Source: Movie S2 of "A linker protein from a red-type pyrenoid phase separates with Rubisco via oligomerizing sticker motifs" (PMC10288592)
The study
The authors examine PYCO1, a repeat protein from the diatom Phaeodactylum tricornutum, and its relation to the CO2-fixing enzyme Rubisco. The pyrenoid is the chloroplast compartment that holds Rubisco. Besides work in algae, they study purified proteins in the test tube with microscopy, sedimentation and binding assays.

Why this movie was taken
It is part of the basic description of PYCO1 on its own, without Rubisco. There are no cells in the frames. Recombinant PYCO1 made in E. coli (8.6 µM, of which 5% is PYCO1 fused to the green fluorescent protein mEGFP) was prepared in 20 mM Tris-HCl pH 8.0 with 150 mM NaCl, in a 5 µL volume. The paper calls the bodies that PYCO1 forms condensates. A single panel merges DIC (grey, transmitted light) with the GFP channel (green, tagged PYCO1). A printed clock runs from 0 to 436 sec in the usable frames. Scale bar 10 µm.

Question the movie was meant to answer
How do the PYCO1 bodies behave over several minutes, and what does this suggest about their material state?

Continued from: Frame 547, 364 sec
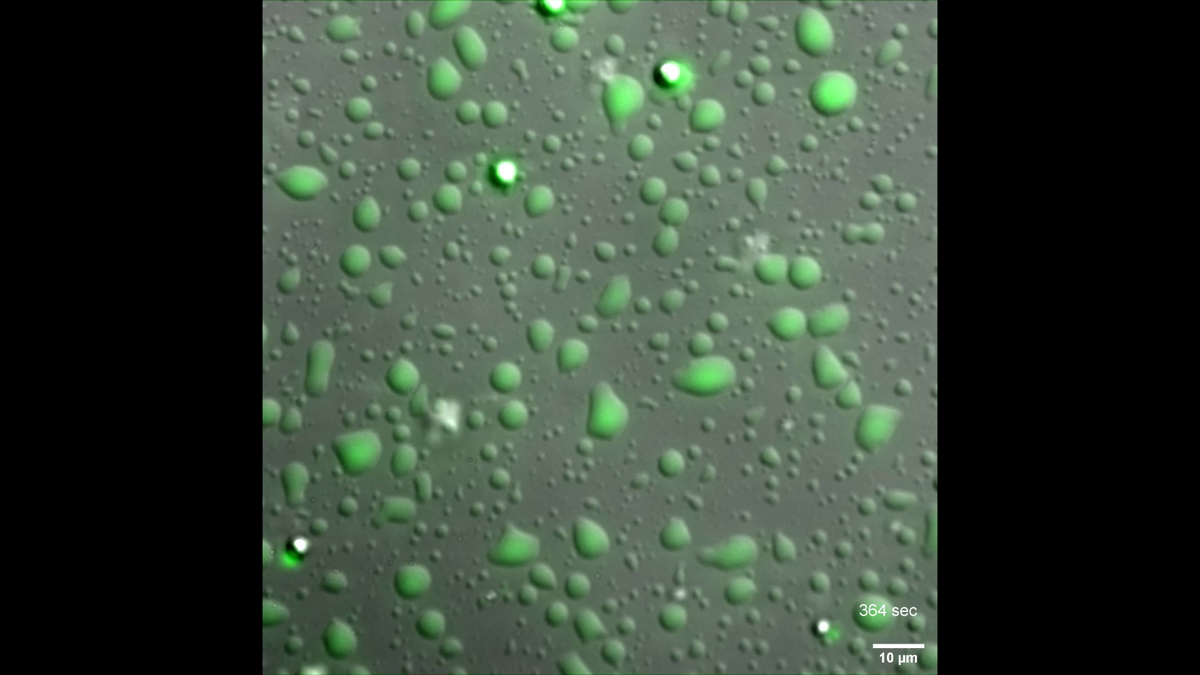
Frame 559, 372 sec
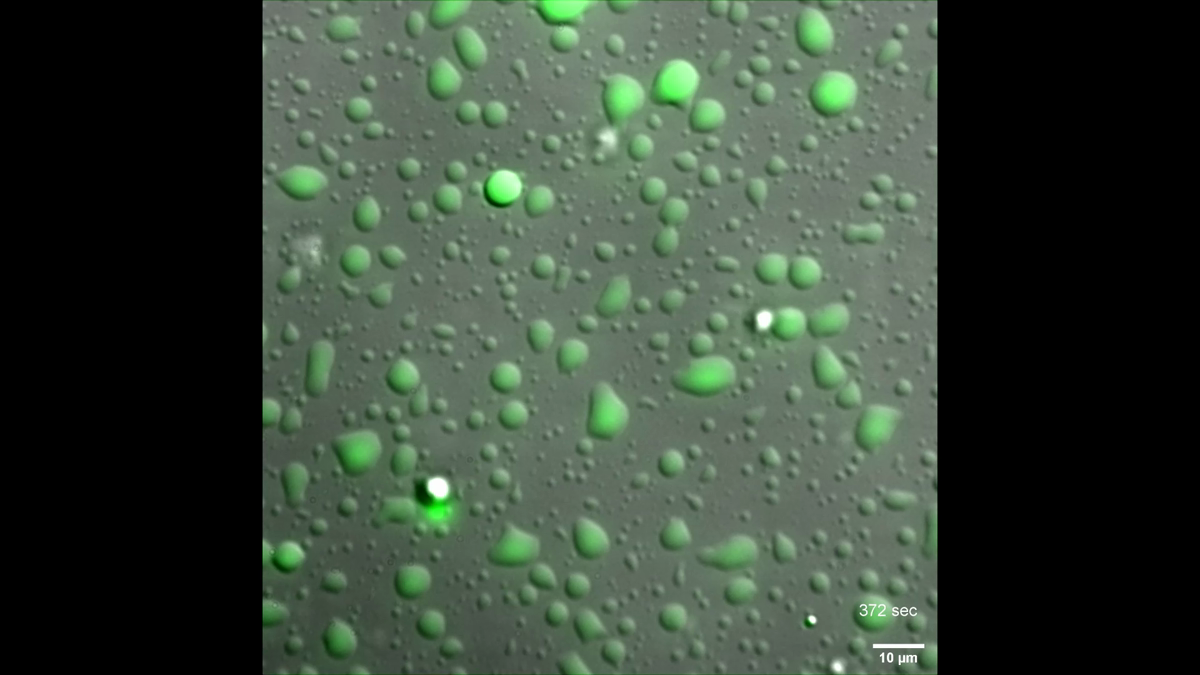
Suspended PYCO1 condensates are still being delivered to the glass at more than six minutes, and newcomers still flatten within seconds. By 368 sec the bright droplet near the top had come down on the pointed condensate, and one broad rounded body has replaced that outline, so the two have probably merged. The droplet at the lower left was also a rounded body by 368 sec, and by 372 sec another, above and left of centre, was resolved as a round condensate; coming into focus explains part of this.

Three blurred droplets travelled about 14–15 µm in nearly the same direction in 8 seconds, while settled condensates stayed put. Buffer flow probably carries suspended droplets sideways as they sink, so it helps decide where they land. One crossed the edge of the bright, tailed condensate near the top and left it without fusing, so they were probably at different heights.

The small pair on the right that had joined by 360 sec filled its neck into a rod with little shortening, which again suggests liquid flow between pinned ends. The recent upper-right fusion stays round, and the side-by-side right-hand pair remains apart.

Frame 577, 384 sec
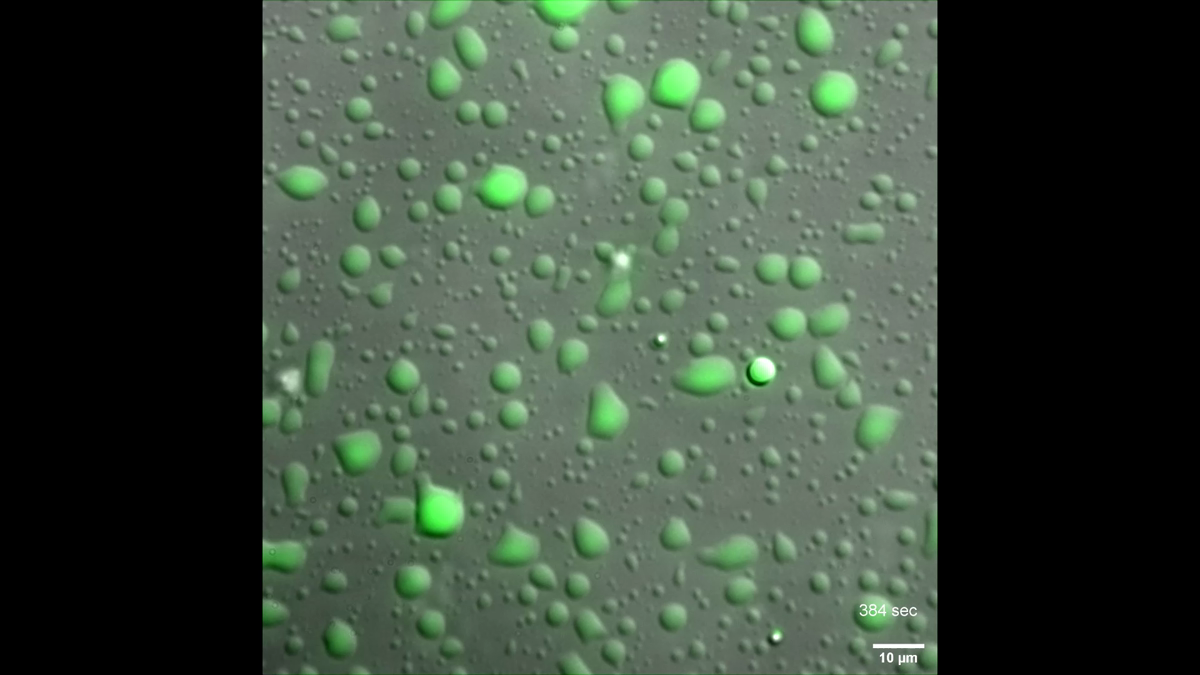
Landing PYCO1 droplets still wet the glass quickly and take in whatever their spreading edge reaches. The round one above and left of centre widened from about 7 to 9 µm by 376 sec, gaining points where small neighbours had sat. The lower-left droplet was round at 380 sec and spread by 384 sec, with a small condensate now drawn into a corner. It abuts a dimmer body without evident mixing, so fusion there is unproven. At the far left, a round condensate and one at the field edge had merged by 376 sec, then became a smooth capsule.

The flow has a height profile. Blurred droplets high above the glass travelled roughly 25 µm in 12 seconds, whereas one descending on the right moved about 6, 3 and then 1 µm in successive 4-second steps as it sharpened. Buffer probably slows near the wall, so droplets lose their drift as they land. This one left the condensate it overlapped without fusing. The right-hand pair remains apart.

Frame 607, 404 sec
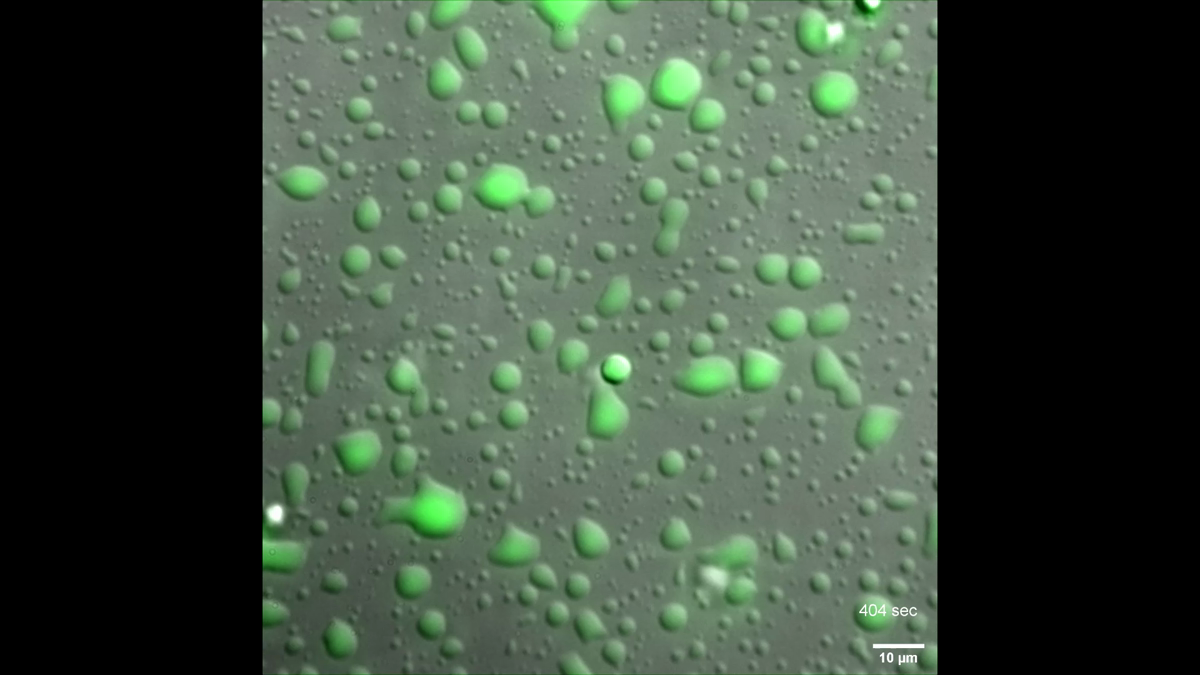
PYCO1's older condensates are still fusing after more than six minutes, so long residence on the glass has not sealed their surfaces. On the right, the triangular condensate and its small lower neighbour, both already settled, are now one bent body. The stacked pair above centre has become a peanut, and the large condensate at the top edge has joined the one below it. Slow creep of wetted edges probably brought these into contact.

The lower-left droplet, whose fusion was unproven, opened a neck into the dimmer body by about 388–392 sec. The junction then filled into a smooth taper, but the far end stayed put, again liquid flow against a pinned edge.

The droplet beside the merged capsule right of centre flattened by 388 sec and broadened, leaving a narrow gap. A central droplet drifted about 21 µm, slowing from roughly 7 to 4 µm per 4 seconds and then nearly stopping as it sharpened, which supports slower buffer flow near the glass. It now sits by the teardrop's tip, not visibly fused.

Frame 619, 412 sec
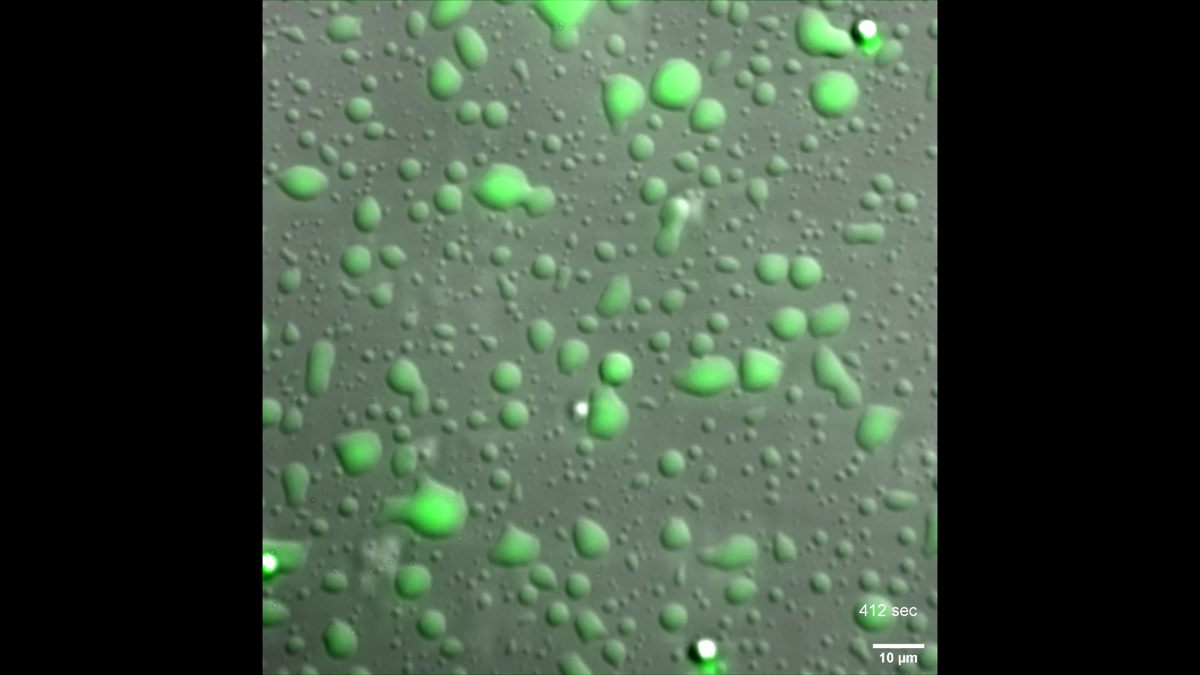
Newly delivered PYCO1 still fuses quickly at nearly seven minutes. At the upper right, a droplet sharpened beside a settled condensate at 408 sec and by 412 sec formed one bent body with it, so the neck opened and filled within about 4 seconds. Settled material also joins: the large bright condensate left of centre has opened a neck to its smaller neighbour, and below it a round body and its elongated companion now look continuous. Neither shows general hardening.

The central droplet has flattened and broadened until its edge meets the teardrop's tip, but a boundary remains. Another droplet dropped past the teardrop without visibly joining it.

Suspended droplets still drift together in nearly one direction. One near the bottom passed two settled bodies without fusing, covering about 7 and then 8 µm per 4 seconds as it sharpened. It was therefore probably still above the wall, so sharpening alone does not prove landing. The side-by-side right-hand pair remains apart.

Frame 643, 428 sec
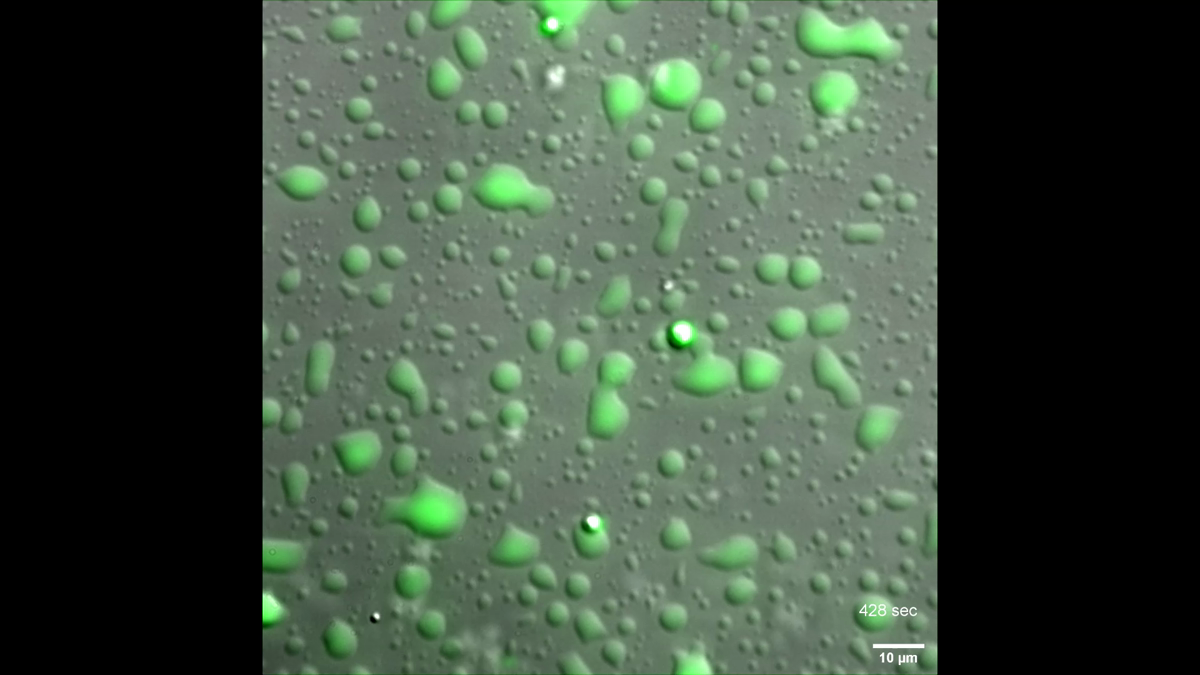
PYCO1's dense phase still fuses and flows on a seconds timescale at more than seven minutes. The central droplet, which met the teardrop's tip with a boundary at 412 sec, opened a neck into it by about 420 sec, and they are now one waisted body. At the upper right, an arriving droplet was still round at 420 sec. By 424 sec it had flattened and linked the bent body to a small neighbour on its far side. Spreading over the glass probably lets one newcomer bridge condensates that had not touched.

Settled material also joins: the small round body above the merged capsule right of centre had opened a neck into it by about 420 sec, and the large condensate left of centre has broadened the neck to its partner with little shortening, as pinned ends would predict.

Buffer flow still delivers droplets. The one now above the merged capsule slowed from about 8–9 to 5 and then 3 µm per 4 seconds as it sharpened, as expected near the glass. It overlaps smaller condensates without proven fusion. The side-by-side right-hand pair remains apart.

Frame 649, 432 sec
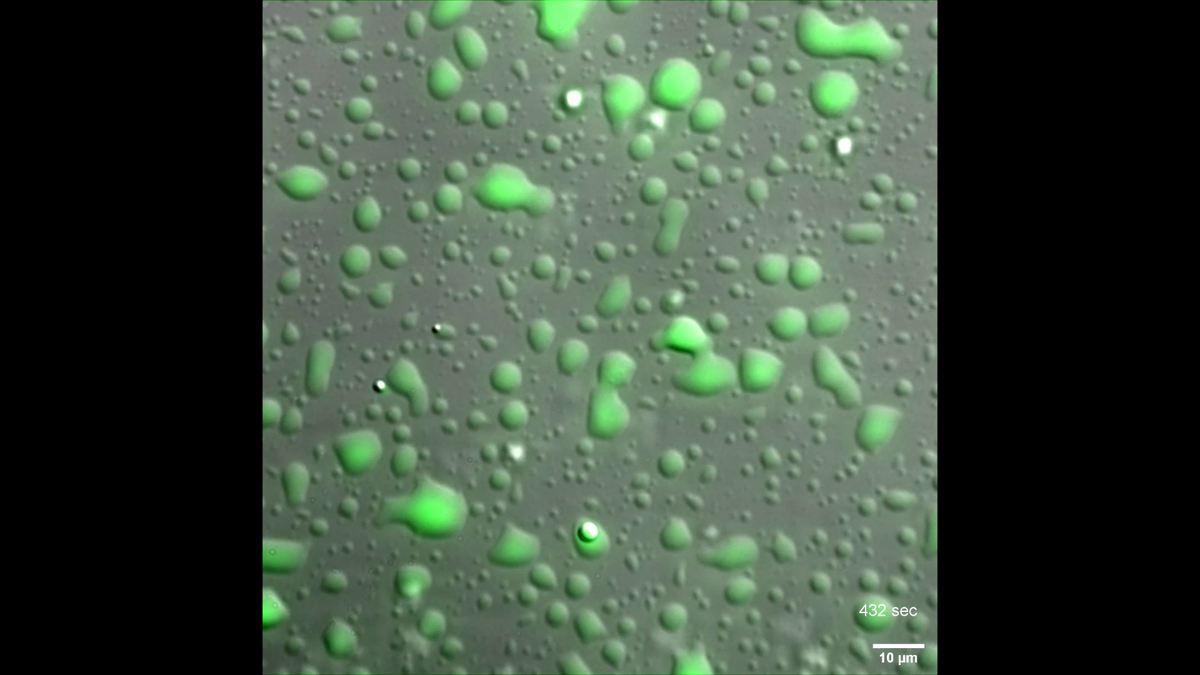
PYCO1 delivered from above still wets the glass and fuses within about 4 seconds at 432 sec, so newly landed dense phase shows no hardening. The droplet that overlapped small condensates above the merged capsule right of centre has flattened from a compact sphere into a broad dome. It now connects to the capsule through the small body between them, and a small neighbour on its other side appears drawn into a corner. This settles the fusion left open at 428 sec and again shows spreading bridging separate condensates. At the top edge, the bright droplet has been replaced by a broader outline of the large condensate, so it probably merged.

Other droplets are still arriving. The one over the lower-centre condensate moved only about 2 µm and remains distinct, so it is probably near contact but not yet fused. Blurred droplets elsewhere shifted roughly 4–8 µm, consistent with faster flow farther from the glass. Older merged bodies and the unfused side-by-side right-hand pair are essentially unchanged, as expected where pinned edges or gaps limit reshaping and contact.

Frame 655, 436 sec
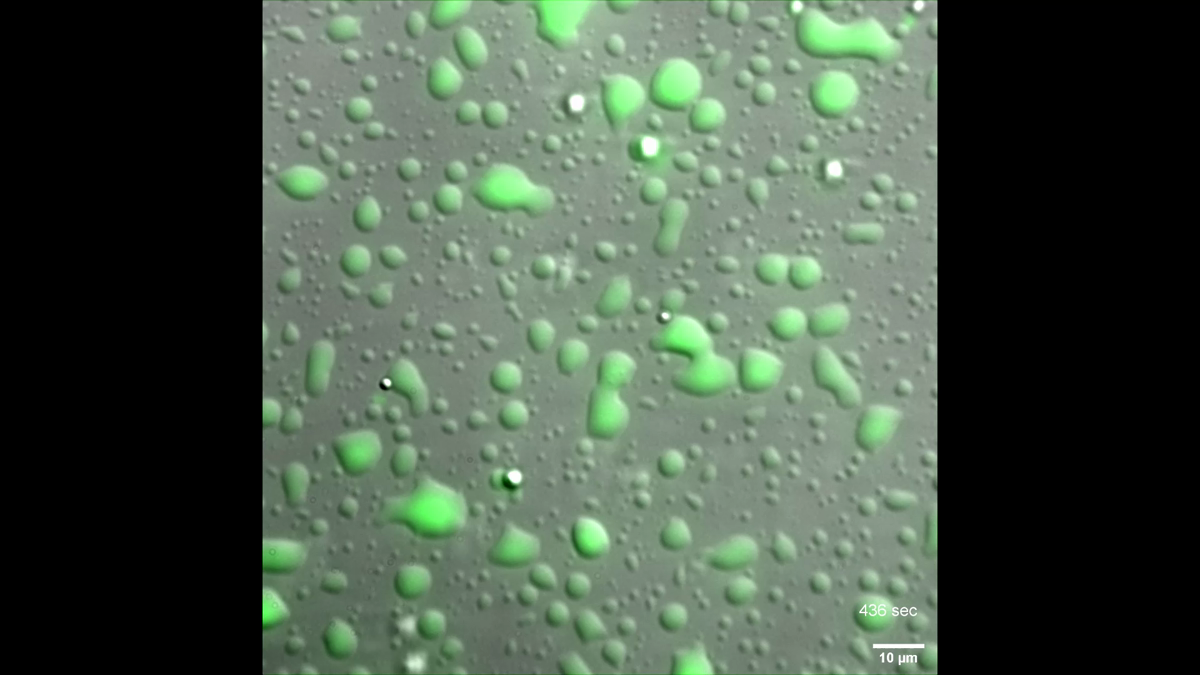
PYCO1's dense phase is still liquid enough to fuse within about 4 seconds at 436 sec. The droplet over the lower-centre condensate, only overlapping at 432 sec, is now part of one smooth, brighter oval. The footprint has barely grown, so the added protein probably makes the body thicker rather than wider. The dome above the merged capsule right of centre has flattened further and their junction has smoothed, while the older spindle and rods keep their shapes, again as pinned edges would predict.

Droplets keep arriving: several drifted about 4–8 µm, most of them sharpening. One at the lower left left the condensate it overlapped without fusing, and the side-by-side right-hand pair remains apart.

Over seven minutes, rapid neck filling and wetting indicate a viscous liquid without detectable general hardening. Isolated settled condensates also crept outward, as their footprints grew while their total PYCO1-mEGFP signal stayed nearly constant. Contact and pinning limit coalescence. Slower ageing, molecular exchange and behaviour with Rubisco in the pyrenoid remain untested here.

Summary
Purified PYCO1 separates from buffer without Rubisco, so self-association alone is enough to form condensates under these conditions. This differs from EPYC1 of Chlamydomonas, which needed Rubisco to demix in similar test-tube work and alone gave only small droplets at very high concentration with crowding (PMC6265248). Many weak contacts between PYCO1's repeats probably hold the dense phase together, though the movie does not show the contacts. At 0 sec, mostly small, round condensates were present. Dense droplets then sank, drifted with buffer flow and spread on the glass: many in the first minute, few from about 110 to 330 sec, then larger ones again until the end. Touching condensates merged: the large pair near the bottom joined at about 44–56 sec, an upper-right droplet joined its neighbour by 340 sec, and the central droplet opened a neck into the teardrop at about 412–420 sec. Necks usually filled within seconds to tens of seconds, but many merged bodies stopped short of round. The far-left spindle, for example, kept its length from about 112 to 436 sec while widening by roughly a quarter. Settled bodies also crept outward: isolated ones gained about 30–55% in footprint between 60 and 404 sec while their total PYCO1-mEGFP signal changed little, so they were flattening rather than taking up much protein. Surface tension probably drives the flow, while adhesion holds the edges. Coarsening came mainly from landing, spreading and coalescence, which produced larger, irregular bodies.

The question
PYCO1 condensates move, wet glass, fuse and partly round up, as expected of a viscous liquid. The movie answers the question partly: it clearly shows how they behave and supports a liquid-like state, but does not measure it. The best evidence is the upper-right fusion between 336 and 340 sec, the central body between 404 and 436 sec, and the peanut above centre whose waist largely fills between 388 and 436 sec. Fast late fusion of new arrivals argues against general hardening within seven minutes. Wetting and pinning prevent simple relaxation measurements: the upper-right body became rounder by widening, with little pulling in of its ends. Viscosity, elasticity, molecular exchange and slower ageing remain untested. Joined outlines also need not mean mixed contents. In the paper's companion movie of PYCO1–Rubisco condensates, differently labelled bodies join but some keep separate labelled regions for more than five minutes; with only one label here, mixing cannot be seen. Nothing here shows the state of PYCO1 with Rubisco inside a pyrenoid.

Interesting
1. PYCO1 wets the glass, and its edges creep outward but rarely retreat. Rounding would then report adhesion as much as viscosity. I am fairly confident; in other condensates, surface adhesion can alter material properties, and common coatings often fail to stop spreading (PMC11145189). Comparing passivated with bare glass, imaging from the side and fusing suspended droplets would test it.

2. Close neighbours may stay apart: the side-by-side right-hand pair remained separate from about 120 to 436 sec, even as the gap narrowed. A buffer film, charged surfaces or a small gap between pinned edges could block fusion. The delay is clear but its cause is not. High-resolution imaging of the gap, varied salt and controlled contact with optical tweezers could separate these.

3. Many isolated small condensates, about 2 µm across, persist for minutes without shrinking. Ripening through the buffer is probably slow, perhaps because little PYCO1 remains dissolved or exchange is slow. I am moderately sure, since seven minutes is short and slow spreading would mask a small loss of width. Measuring dilute-phase concentration, photobleaching whole condensates and tracking sizes for hours would test this.

